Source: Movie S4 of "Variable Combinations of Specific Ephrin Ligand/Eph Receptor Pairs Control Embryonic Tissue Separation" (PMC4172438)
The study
The authors work with early Xenopus (frog) gastrula embryos and ask how ephrins and Eph receptors, signalling molecules on the cell surface, act where ectoderm meets mesoderm and within each tissue. They test this on tissue explants and on single cells, changing ephrin, Eph or cadherin levels.

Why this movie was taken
It is the control for movies of manipulated mesoderm cells. Mesoderm was dissociated into single cells and plated on fibronectin-coated glass. The caption calls the cells wild-type; the matching figure legend says control morpholino-injected. Cells carry a membrane-targeted fluorescent protein (GFP or Cherry; which one is not stated for this movie), shown in grey, so bright lines are cell membranes. Single panel, spinning disc confocal, 40x objective, two to three planes merged. The methods give one image every 2 to 5 min; the figure legend gives a 1 h recording. No clock or scale bar is visible in the two frames seen. Arrowheads were added by the authors to mark places of interest.

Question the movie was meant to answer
How do control mesoderm cells behave towards one another when they meet, and what happens to any contacts over time?

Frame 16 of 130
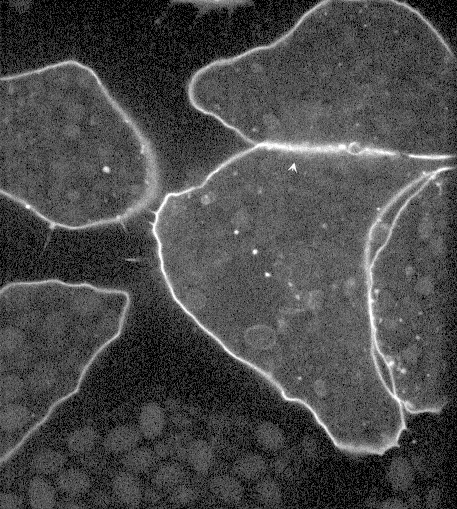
Each gastrula mesoderm cell here faces two competing signals when it meets a neighbour. Cadherins bind across the contact and, through catenins and actin, help it spread. Ephrins binding Eph receptors can instead trigger, often through Rho and myosin, cortical contraction and detachment. Fibronectin gives the cells a substrate to grip through integrins, so they can spread, crawl and meet. As controls with normal ephrin, Eph and cadherin levels, they show how mesoderm balances adhesion against repulsion, the baseline for the manipulated cells.

The central cell already has two neighbours. Its border with the upper cell, which the authors mark with an arrowhead, is long, straight and closely apposed, as expected of an established adhesion; its brightness comes at least partly from two labelled membranes lying together, so it does not measure cadherin. A small membrane ring is embedded in this border. Against the cell on its other flank, the two membranes touch along the middle but separate around narrow gaps toward both ends, so that contact is either still closing or starting to open; at the base of the upper gap a faint line closes off a rounded pocket. A third cell lies just across a gap, where short, filopodium-like projections from the central cell point toward it, without clear contact. Bright puncta inside the cells are probably endocytic vesicles. The rounded bodies at the bottom are probably yolk platelets of a weakly labelled cell. One frame cannot show which contacts will last.

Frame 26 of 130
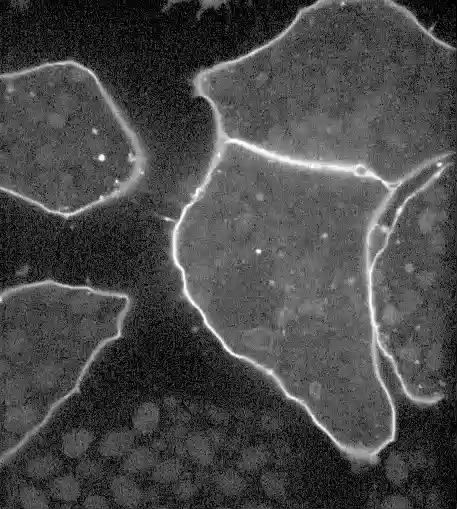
The central cell remodels its contacts in opposite directions, probably within a few minutes. With the upper cell, adhesion holds: the junction's outer end has advanced and the sharp notch between the two free edges has opened into a nearly smooth outline. This wider contact angle suggests low net tension along the contact relative to the free cortex, probably because cadherin adhesion prevails there. The contact has shifted rather than clearly lengthened, because at its other end the central cell has withdrawn the thin corner it had wedged between its two neighbours.

The flanking contact is now opening, at least for the moment. Its membranes stay together in the middle but no longer meet at the lower end, and the upper gap has widened. Local Eph-driven contraction could do this, but so could pulling as the cells crawl.

Toward the third cell, both margins have drawn back, leaving one filopodium extended. No contact formed, so this retreat is not evidence of contact repulsion.

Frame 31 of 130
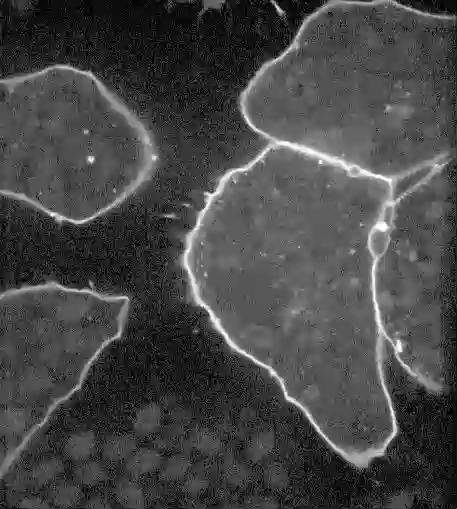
The central cell's adhesion with the upper cell is now losing ground at its outer end. The upper cell has pulled in and rounded its free corner, and the shared border is roughly a third shorter, while its inner end has hardly moved. The nearly smooth outline has become a sharp notch again, so the low relative tension inferred earlier was temporary. Stronger cortical contraction, perhaps Eph-driven, or withdrawal from fibronectin could peel the edge back. The remaining border stays tight, so this is partial shrinkage, not separation.

The flanking contact does the reverse at its upper end: the membranes now meet again above the rounded pocket, probably as cadherin adhesion re-forms. The pocket itself is not new, since it already lay at the base of the open gap, but it now stands out as a closed ring with a bright cap of membrane. The lower gap persists, so the opening noted before was only partial.

As the central cell's free margin retreats, thin strands remain ahead of it, probably retraction fibres or filopodia with bases out of focus. The third cell advances slightly without touching.

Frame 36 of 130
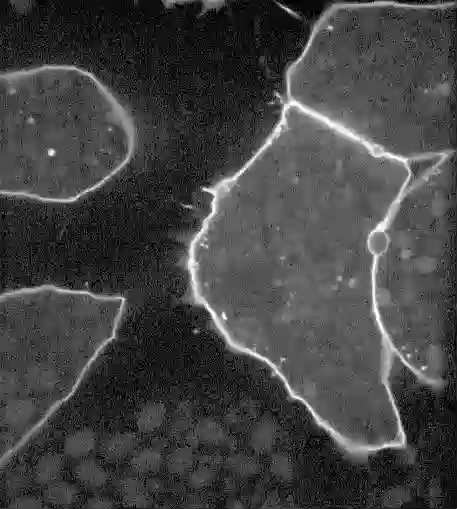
The central and upper cells keep their adhesion while both change shape, so the shrinkage seen last time has stopped. The upper cell withdraws the rounded lobe that overhung the junction, and the central cell's shoulder advances into the space. The notch opens into a wide angle again, while the border shifts and tilts almost as a unit, with its small membrane ring still embedded near the inner end. Border length is similar or slightly greater, so cortical contraction or substrate release has reshaped the free edge without breaking the cadherin contact. Fine spikes beside the junction are probably retraction fibres left by the lobe.

The flanking contact closes further: the slit above the ring has become a tight seam, and the lower split has moved slightly outward. The ring is now round, and its interior is at least as bright as either cell's cytoplasm and far brighter than the medium. It is therefore hard to explain as medium trapped between the cells; a protrusion of one cell or a fold of membrane seen face-on fits better.

The third cell retreats without touching, so contact repulsion need not be involved.

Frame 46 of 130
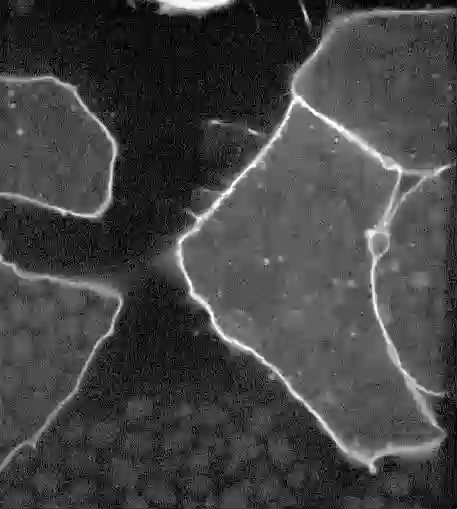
The central cell keeps both adhesions while extending the one on its flank. Its lower end swings toward the flanking cell, and the open split there closes progressively from the middle outward, like a zipper, as expected if cadherin binding and protrusion now outweigh contraction. At the upper end, a narrow slit reopens above the ring, while the upper and flanking cells now appear to meet along a short seam, so the three cells redistribute their contacts around a shared gap. The ring persists, which weakens the bleb idea, since blebs usually retract within minutes; a trapped fold is possible.

The border with the upper cell keeps nearly the same length; its outer notch briefly reappeared, then smoothed.

The central cell's free margin sharpens into a point with a faint, flat sheet ahead, probably a lamella on fibronectin. It faces the similarly hazy corner of the lower of two cells across the gap, but contact is not resolved. The other cell briefly protruded, then withdrew without visible contact.

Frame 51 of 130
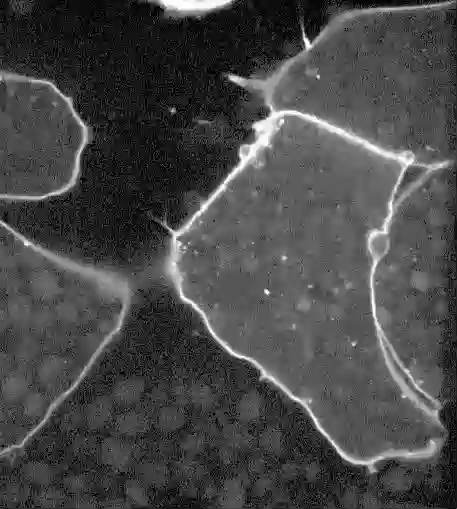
The upper cell pushes forward along its adhesion with the central cell. Its free edge sends a pointed protrusion over the fibronectin, while the central cell gives up its sharp corner; the shared border tilts, bows at its outer end and becomes slightly longer without coming apart. Just below, the central cell's margin gathers into bright folds and small rounded bulges, probably excess membrane thrown up as the cortex contracts, or blebs. Local Eph signalling could drive this, but so could mechanical crowding.

The flanking contact trades adhesion between its ends again. Above the persistent ring the membranes rejoin, shrinking the slit to a small triangle, while the lower seam unzips upward into a narrow gap, so the closure described last time was temporary.

Across the gap, the lower cell and the central cell edge closer, with hazy lamellae facing each other and no resolved contact. The other cell withdraws untouched, so its retreat needs no contact signal.

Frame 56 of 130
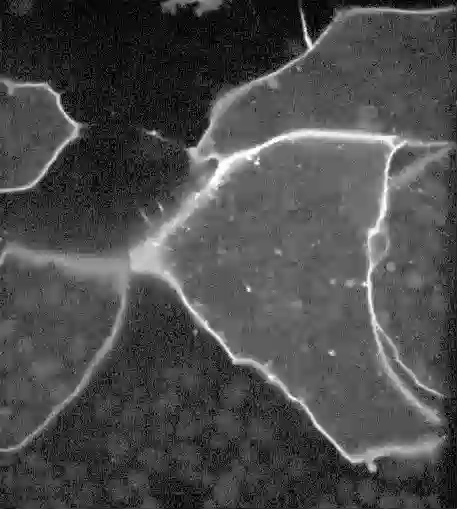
The central cell now appears to make its first contact with the lower cell across the gap. Both push hazy, probably lamellar fronts over the fibronectin, and these meet at a short, straight edge, with a bright wedge of membrane on the central cell's side. Overlapping or folded membranes could explain that brightness, and because planes are merged, one cell may simply overlie the other. Whether cadherins hold this contact or Eph signalling makes the cells recoil is now directly testable; neither shows any retreat yet.

The upper cell keeps advancing along its adhesion with the central cell, lengthening the shared border by about a third. The earlier folds have largely smoothed into the border and free margin, so they were transient, perhaps reserve membrane used for spreading. The upper cell's tip and the other cell's newly pointed corner face each other without resolved contact.

The flanking contact holds in the middle, while its lower split widens slightly. The ring keeps its width but blurs on its outer side, and it begins to bulge into the flanking cell as the central cell's membrane straightens beside it.

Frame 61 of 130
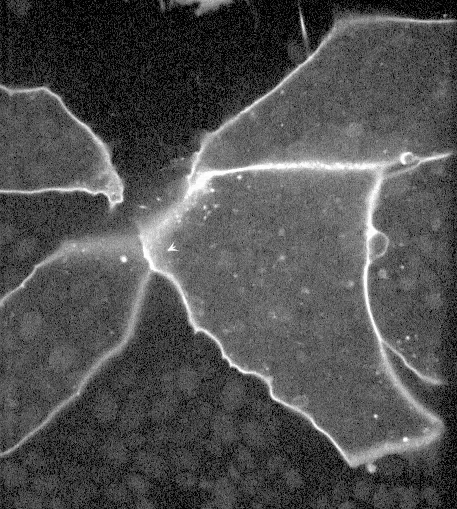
The central cell and the lower cell across the gap turn their first touch into a real contact, with no recoil from either one. The meeting edge has roughly doubled in length and sharpened into a bright line, which the authors mark with an arrowhead. Cadherin binding, coupled to actin, probably lets the two fronts zip together, outweighing any Eph-driven contraction at this point. Double membrane explains at least part of the brightness, and whether the contact will last is still open.

The central cell's border with the upper cell straightens and shifts into the central cell's side at nearly unchanged length, while the upper cell's pointed tip disappears. At its inner end, the upper and flanking cells close most of the three-cell gap, leaving a thin slit. A small ring now lies on their seam; it is probably the one that had been carried along the inner end of the upper-central border, because that border no longer holds one. The larger ring now bulges clearly into the flanking cell, with an unbroken, bright seam running past it on the central cell's side. The lower split persists.

The other cell now crawls far toward the gap on a ruffled tip, but touches nobody yet.

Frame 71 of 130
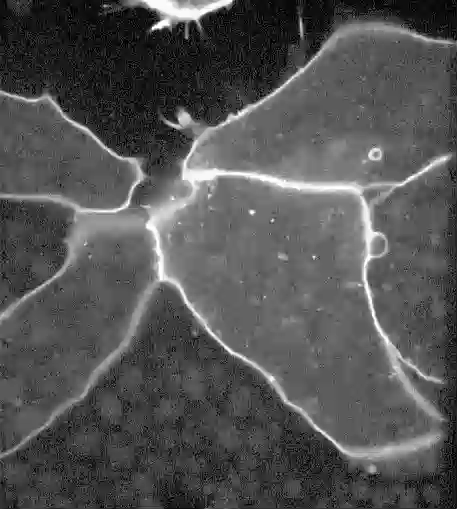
The central and lower cells strengthen their new contact instead of recoiling. Their shared edge lengthens by nearly half and stays tight and bright, so adhesion, probably cadherin-based and actin-linked, still outweighs any Eph-driven repulsion here. The movie holds the marked image, so all of this happened in a single step between recorded images.

The other cell replaces its ruffled tip with a broad, blunt front and now seems to meet the lower cell, whose hazy lamella has spread toward it. Their margins abut along a short, straight edge, though one may overlie the other. Neither visibly retreats yet, and the other cell remains separated from the central cell.

The upper cell pushes into the central cell's inner corner, keeping their border near its former length. The slit between upper, flanking and central cells widens into a small triangle, so its closure was temporary. The small ring is gone from that seam and a similar one lies inside the upper cell, possibly membrane it has internalised. The larger ring still bulges from the flanking contact into the flanking cell.

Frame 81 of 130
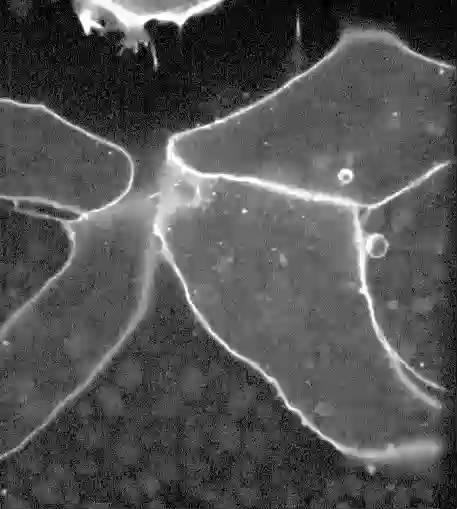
The central and lower cells begin to lose part of their new contact. First their lower end unzips while the upper end advances, so the length holds; then the sharp, bright seam shrinks to well under half, and the two margins below lie apart as a narrow wedge. Higher up, their hazy fronts still meet and probably overlap, so this is partial peeling, not separation. Eph-driven contraction is possible, but the lower cell could also be shifting its grip on fibronectin; neither cell recoils sharply. The strengthening noted last time was therefore not lasting.

The upper cell takes in its bleb-like tip and pushes a blunt corner into the gap, slightly lengthening its border with the central cell while that border tilts without opening. At its inner end, the three-cell triangle shrinks to a thin slit. The small ring moves independently inside the upper cell, supporting internalised membrane.

The larger ring starts to bud into the flanking cell. It keeps its place while the contact moves away from it, and only a bright neck now ties it to the seam.

The other cell smooths and rounds its front, drawing back slightly. It still appears to touch the lower cell, along a shorter edge, with a slit opening beside it.

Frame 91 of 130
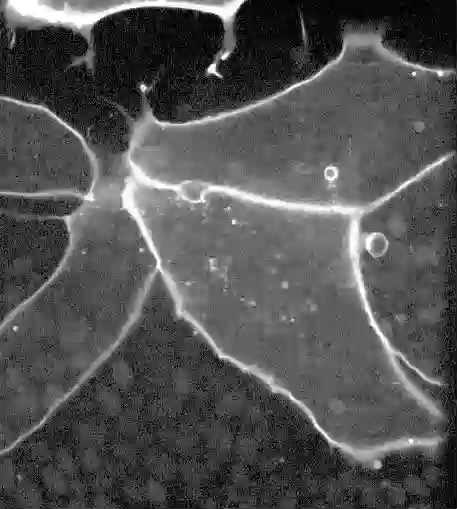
The central and lower cells restore their contact, so the peeling described last time was temporary. Early in the interval, the lower wedge zips partly shut and the hazy overlapping fronts above resolve into one bright seam, about four times longer than the short stretch left before; it then straightens and holds. Cadherin adhesion probably prevails again, with the fronts shifting from overlap to abutment, although a focus shift could exaggerate that sharpening.

The upper cell keeps crawling outward along the central cell, lengthening their border by about a fifth and sending fine filopodia from its corner. A rounded membrane ring now sits in this border, where the central cell's margin had been notched and hazy before the upper cell passed it, so a pocket caught between the two cells is more likely than a bleb. The larger ring still hangs on its neck inside the flanking cell. At the inner end, the three-cell slit closes.

The other cell instead withdraws its front, and its contact with the lower cell shrinks nearly to a bright point as the slit beside it widens. Repulsion could cause this, but so could weak grip on fibronectin. Above, a brightly labelled cell extends branched protrusions without touching anyone.

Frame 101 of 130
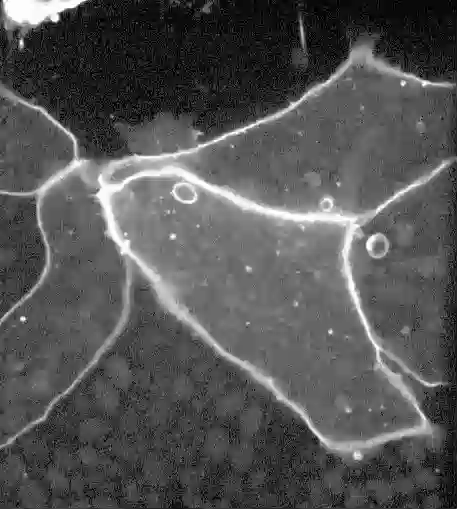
The central cell and its neighbours now move together without losing contact. The central cell advances on the lower cell while its rear corner draws in, and the lower cell gives way at nearly the same pace. Their tight, bright seam shifts almost as a unit but loses about a quarter of its length late on, as its lower end opens again. Adhesion is probably transmitting crawling force, although the lower cell may also be crawling by itself.

Two membrane rings come free of their contacts. The one in the flanking contact loses its neck and lies detached inside the flanking cell, and the one in the upper border now lies inside the central cell. Each looks like membrane taken in from a cell contact, as known for Eph–ephrin complexes, where one cell can engulf part of its neighbour's membrane (PMC5836524). The label cannot show whose membrane it is, and merged planes cannot prove that the rings are fully inside.

Late in the interval, the other and lower cells rebuild their contact from nearly a point into a continuous edge as the slit closes. Their earlier withdrawal was therefore temporary, which argues against lasting repulsion.

The upper cell collapses its blunt corner into a narrow tongue over the central cell's rising shoulder. A faint, ragged sheet, probably a thin lamella on fibronectin, remains beyond its edge, while their border stays closed and lengthens slightly. The brightly labelled cell retracts its branches without touching anyone.

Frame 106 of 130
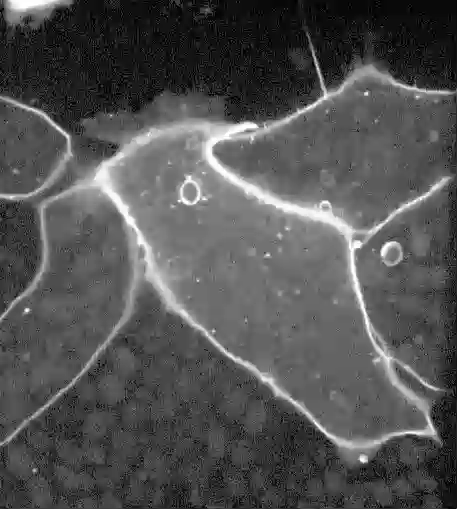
The central and upper cells exchange territory. The upper cell pulls its narrow tongue back into a blunt, rounded end, and the central cell spreads into the space, with a broad, ragged sheet, probably a lamella on fibronectin, beyond its new free edge. Their border shortens by about a sixth, or by a third if the part wrapped around the upper cell's end is left out, but it stays bright and closed, and the central cell curls a bright tip around that end. Adhesion, probably through cadherin, therefore holds while the contact shrinks; Eph-driven contraction or released substrate grip could have withdrawn the tongue.

The other cell rounds off and its contact with the lower cell unzips from its outer end, so the rebuilding noted last time was brief. The central and lower cells keep a tight seam and lengthen it again as the wedge below narrows under hazy, possibly overlapping membrane, so the late shortening did not last.

The ring in the central cell stays behind as the border moves off, and the larger ring drifts deeper into the flanking cell, away from the contact it came from. Both movements strengthen the case for internalised membrane.

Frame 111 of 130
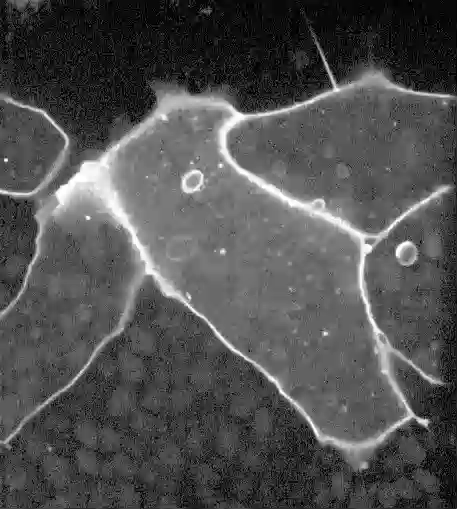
The central cell advances at one end and draws in at the other, as a crawling cell does, while keeping its contacts. Its free margin moves into the space held last time by the ragged sheet, leaving only scraps ahead, so that sheet was probably a leading lamella. At its far end, beyond the flanking contact, the corner shortens and leaves a stubby strand, probably a retraction fibre.

The central and lower cells extend their seam by roughly a fifth, and the haze over its lower wedge resolves into a clean vertex, so adhesion there is still gaining. Beside its outer end, a thick, bright, hazy band now runs along the lower cell's front. The central cell may be reaching over its neighbour, or the lower cell may be ruffling as its front contracts; merged planes cannot separate these. Neither cell detaches.

The upper cell's end retreats slightly, but the border stays closed, and the central cell's curled tip gives way to a smooth, wide angle. The lower and other cells now barely touch, if at all.

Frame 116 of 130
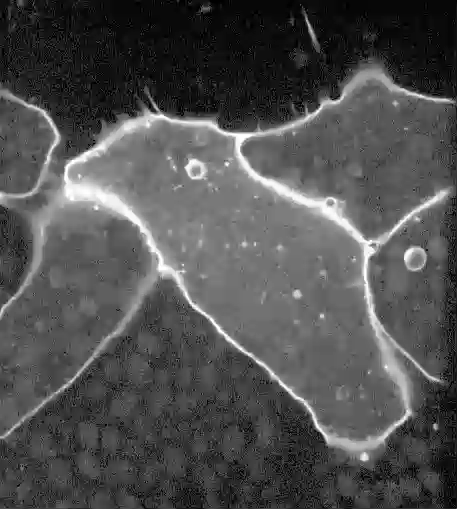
The central cell turns its advance sideways along the lower cell. Its upper free margin pulls in, leaving thin spikes that are probably retraction fibres, while a blunt lobe fills the place of the thick, hazy band. That favours my earlier reading that the central cell was reaching over its neighbour, not that the lower cell was ruffling. The seam beneath the lobe is bright, curved and longer by roughly a fifth, so adhesion, probably cadherin-based, seems to spread with the protrusion, and neither cell recoils; overlap in merged planes could add to the brightness.

The upper cell draws its end back further and bulges elsewhere along its free edge, leaving a detached strand, probably a broken retraction fibre. Its border with the central cell shortens slightly but stays closed.

At its far end, the central cell loses the stubby strand and rounds off, while the flanking contact keeps its lower split. The other cell withdraws slightly, with only haze linking it to the lower cell.

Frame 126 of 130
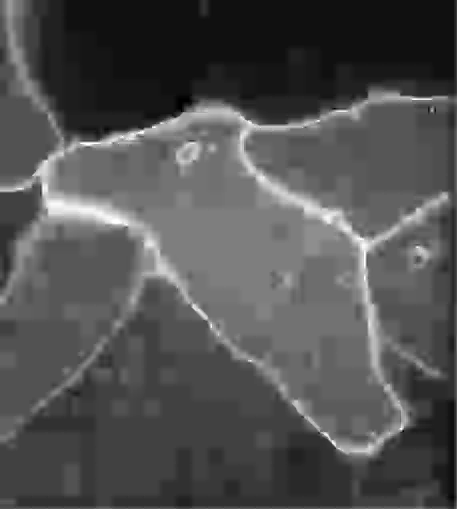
The central cell gains a new neighbour. Its blunt lobe keeps advancing along the lower cell until it touches the other cell, first at a small, bright knot of membrane with tiny gaps, then along a short, continuous edge. The other cell's free margin also swings outward, so both cells probably contribute. Spreading of the touch without recoil suggests that cadherin adhesion again outweighs any Eph-driven contraction, although the contact is too young to call stable.

The other and lower cells lose the haze that linked them, leaving an open gap bordered by the central cell's tip. This amounts to a neighbour exchange, but repulsion, weak grip or the central cell's intrusion could each have separated them.

The central and lower cells keep their seam at similar or slightly greater length. The central cell pushes a small bulge beside the upper cell while their border stays closed. The flanking contact still holds, with its lower split open. Coarse compression prevents judging vesicles here.

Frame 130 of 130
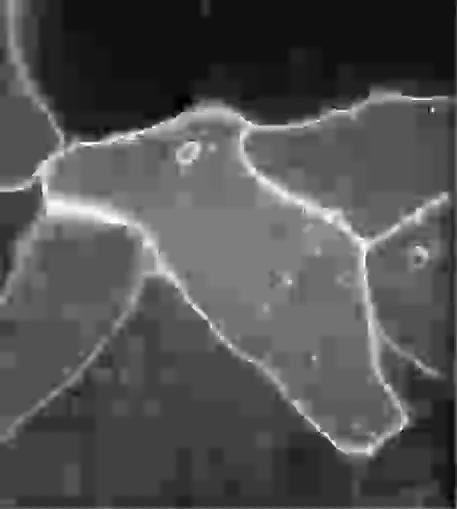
The cells show no resolvable movement here, and the movie appears to end on a held image, so this stillness does not show that the contacts have stabilised. In particular, the new touch between the central and other cells remains untested, with neither lasting adhesion nor recoil shown. The puncta that emerge inside the central cell, probably endocytic vesicles, come from the image sharpening and do not show new uptake.

The flanking cell's free margin now resolves as a smooth curve meeting the central cell at a narrow wedge, whereas the upper cell's border ends in a wide angle. Contact tension relative to the free cortex may therefore differ between neighbours, although grip on fibronectin also shapes these angles.

Over the movie, these control cells kept most contacts while repeatedly zipping and peeling their ends; only the other and lower cells clearly parted. That fits adhesion prevailing over repulsion, but membrane label alone cannot assign either to cadherin or Eph signalling.

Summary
Gastrula mesoderm cells grip fibronectin through integrins and crawl. When they meet, cadherin adhesion is expected to spread the contact, while Eph–ephrin signalling can contract and detach it. The movie holds each of 21 recorded images for five or ten frames, so a recording of about 1 h means roughly 3 min per image; faster events would be missed.

At frame 16 the central cell already adhered to the upper and flanking cells. It kept both contacts to the end, though their ends repeatedly peeled and re-zipped. The upper and flanking cells met by frame 46 and built a border between themselves. Across the gap, lamellar fronts of the central and lower cells touched around frame 56. That contact lengthened by 61–71, shrank to well under half at 81, recovered fully by 86–91, dipped at 101 and then more than doubled by 121, surviving about 40 min of observation. The other and lower cells touched near frame 71, but their contact came and went and was lost by 121. There, the central cell's advancing lobe touched the other cell, completing a neighbour exchange. Meanwhile membrane rings left two contacts and came to lie inside the flanking and central cells (76–106).

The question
Control mesoderm cells usually adhere when they meet. They keep their contacts while remodelling them, without sharp, sustained recoil. The movie shows this clearly for these few cells: long-lived contacts in frames 16–130, and a new contact forming and surviving partial peeling in frames 56–130. The contact between the other and lower cells is the exception (71–121), and the central cell's last touch is too young to judge.

As a general answer it is partial, because it shows one field and few encounters. Alone it cannot show whether cadherin maintains these contacts, or whether Eph signalling, fibronectin grip or crawling causes the peeling. The companion movies help: a cadherin-depleted mesoderm cell fully detaches from a broad contact within a few images, whereas cells depleted of both cadherin and EphB4 stay together. A later review of this system says repulsive signals within mesoderm detach cells only when cadherin is lowered (PMC5537356). Partial peeling here fits that balance but does not prove it.

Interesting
1. A ring in the flanking contact, present as a pocket from frame 16, bulges into the flanking cell (61–71), hangs on a bright neck (76–96), is free by 101 and then drifts inward. A second ring, formed where the upper cell passed a notch in the central cell, enters the central cell (81–101). A third small ring moves from the contacts into the upper cell (61–71), though it lies back at the border by 116–121. Cells may internalise junctional membrane, perhaps with a neighbour's membrane, as known for Eph–ephrin complexes (PMC5836524), although these rings are large. Confidence is moderate to high for uptake of the first two and low for transfer. Test: mix GFP- and Cherry-labelled cells, add fluorescent dextran, tag ephrins and image full stacks.

2. The central cell's lobe follows the lower cell and ends between two former neighbours (106–130). This could be an isolated-cell version of intercalation, with adhesion providing traction. The exchange is clear, but the mechanism is a guess. Test: track many encounters with reduced cadherin or altered fibronectin.

3. The outer angle between central and upper cells switches between notch and smooth outline (16–46), while the flanking contact keeps an open lower split. Cortical tension may pulse and differ between neighbours. Confidence is low to moderate, since substrate grip also shapes angles. Test: image myosin and actin, cut cortices by laser, and repeat with Eph signalling blocked.

